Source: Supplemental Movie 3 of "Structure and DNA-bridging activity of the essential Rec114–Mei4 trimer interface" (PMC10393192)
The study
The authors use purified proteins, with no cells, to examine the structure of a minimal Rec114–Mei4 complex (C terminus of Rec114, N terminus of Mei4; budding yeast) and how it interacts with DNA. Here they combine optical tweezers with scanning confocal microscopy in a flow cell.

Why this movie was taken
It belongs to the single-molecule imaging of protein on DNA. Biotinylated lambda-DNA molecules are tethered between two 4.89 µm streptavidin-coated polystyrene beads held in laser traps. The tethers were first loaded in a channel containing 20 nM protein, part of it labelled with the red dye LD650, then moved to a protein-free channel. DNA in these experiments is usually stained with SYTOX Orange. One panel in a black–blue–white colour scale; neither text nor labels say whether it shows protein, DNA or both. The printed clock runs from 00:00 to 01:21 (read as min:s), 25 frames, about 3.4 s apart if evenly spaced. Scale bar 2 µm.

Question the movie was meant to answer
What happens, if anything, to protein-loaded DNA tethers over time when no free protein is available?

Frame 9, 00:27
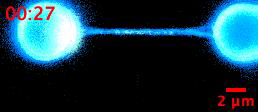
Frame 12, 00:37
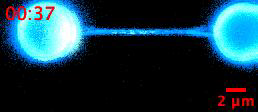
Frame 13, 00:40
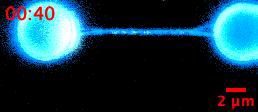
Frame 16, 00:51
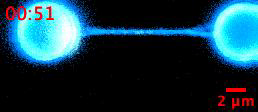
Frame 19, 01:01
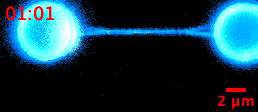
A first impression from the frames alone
Slow opening of the DNA fork that nearly stalls, as if peeling force and adhesion come close to balance. Frames: the funnel develops two arms with a dark gap from about 20–27 s, the gap is clearest at 75–81 s, and the junction fluctuates while shifting only slightly into the span. Known physics: two filaments held by adhesion and pulled apart at a fork settle where the peeling component of tension balances adhesion per unit length, and lengthening the arms narrows the angle and lowers that component. Inference: the fork angle could be a built-in gauge of Rec114–Mei4 bridging strength, and slow drift would report bridges thinning out once free protein is gone.

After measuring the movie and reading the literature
Bundled DNA strands slowly unzip without free protein
In the one washout movie, DNA strands bundled by a yeast meiotic protein slowly come apart at both bead ends as the protein signal fades, as the source paper already shows; a stalled fork set by a force balance is not demonstrated.

Several lambda-DNA tethers bundled by the Rec114-Mei4 domain were moved to protein-free buffer. The reader saw the fork at the dimmer bead open and nearly stall, and proposed that peeling tension and adhesion almost balance. The tests this needs (force record, bead step, return of protein, protein-free multi-tether control) cannot be run: there is one washout movie, one bundle, and none of the four other movies repeats it.

What is seen: the fork opens. Its width contour moved about 0.75 µm in 81 s, with the adjacent bead edge steady to one pixel. The unsmoothed fork spread rose 0.43-0.53 px/min under all nine window and floor choices. Both of two ends open; the reader missed the left. Mid-span widened slightly, so brightening adds a little. The gap is convincing only from about 64 s, and averaged early frames already hold two shoulders.

A stall is not shown. A straight line fits at least as well as a saturating curve. Against this, the smoothed trace is flat over its last seven points and late slopes are imprecise, so a late slowdown remains possible.

Span protein signal decayed at 0.038 per second, near the published 0.034, and fastest close to the ends, though the outermost right segment did not fit that order and a protein-end estimate did not recede steadily. In the protein channel arms merged, in one movie. The likeliest account is protein loss without replacement, letting offset-anchored duplexes part. The timing is seen; the peeling force is inferred, and bleaching is not separated from dissociation.

A simple balance, with constant tension and adhesion proportional to displayed protein, predicts arms growing 3.2-4.2-fold; extrapolated arms grew about 1.4-1.5-fold. The display is clipped and the vertex lies inside the optical blur, so this only weakens the idea. With fixed anchors the narrowing angle merely restates arm length.

The paper already says coaligned tethers came apart with protein dissociation. Figure 5E shows what appears to be this field, arrowheads moving inward at both ends; Figures 5F and S11C show force-driven unbundling; the text suggests offset anchors. Figure S12 concerns other binding modes, and Methods give no washout force. The angle equation is known for axons (PMC5478281), and H-NS bridge strength has been measured by pulling (PMC5681504). What is left is fork kinetics in a single bundle and an untested gauge idea. I score it low.

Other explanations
1) Quasi-static adhesion-tension balance (reader). Needs force record, bead step, protein return: none can be run. FOR: angle falls as arms lengthen; late slowdown not excluded; Movie 1 re-zips (1 movie). AGAINST: with constant tension and adhesion proportional to displayed protein, arms should grow 3.2-4.2-fold between the first and last 5 frames; extrapolated arms grew about 1.4-1.5-fold for an anchor at x=207-213 (inference; assumes linear display). With fixed anchors, angle and arm length are one variable. About 10%; true stall about 5%. It overlaps the main account, differing only in whether the fork is at equilibrium.
2) Display or brightening effect: FOR: mean span blue rises 147 to 179 and mid-span widens slightly. AGAINST: both ends widen at least twice as fast as any span control with three floors. Contributes to visibility; about 5% as sole cause.
3) Bead rotation or drift: rotation not measured. AGAINST: right bead edge within 1 px, both ends open. About 5%.

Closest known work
Nearest: PMC10393192 (source; opened): same movie, unbundling and anchor-offset idea. Left over: fork kinetics, which I measured in one bundle, and an untested angle gauge.
PMC5478281 (axon zippers; passages opened): gives S = 2T(1 - cos(beta/2)) and uses angle plus tension for adhesion; axons, not DNA.
PMC5681504 (H-NS; passages opened): AFM rupture of DNA-H-NS-DNA bridges, about 60 and 110 pN, and cites earlier optical-tweezers bridge unzipping; no fork imaging.
PMC13168374 (ComEA; passages opened): bridging within one DNA, sub-pN force; no two-tether fork.
PMC9882322 (preprint of the source; not opened).

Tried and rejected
Fixed-threshold widths: biased by brightening; its left-junction finder never left its start. Protein-end centroid: did not recede steadily, dominated by floor noise late; kept as a negative. Earlier vertex groups gave 6.3° at the end; equal 5-frame groups with bootstrap give 7.3° and replace it. My first prediction of 4.7-fold against 1.65-fold arm growth used unmatched times; matched windows give 3.2-4.2 against about 1.4-1.5. Saturating fit did not beat a line, but late-only slopes cannot settle it. Arms closer than the blur (sigma 1.9 px) are unresolved, so vertices are extrapolated.

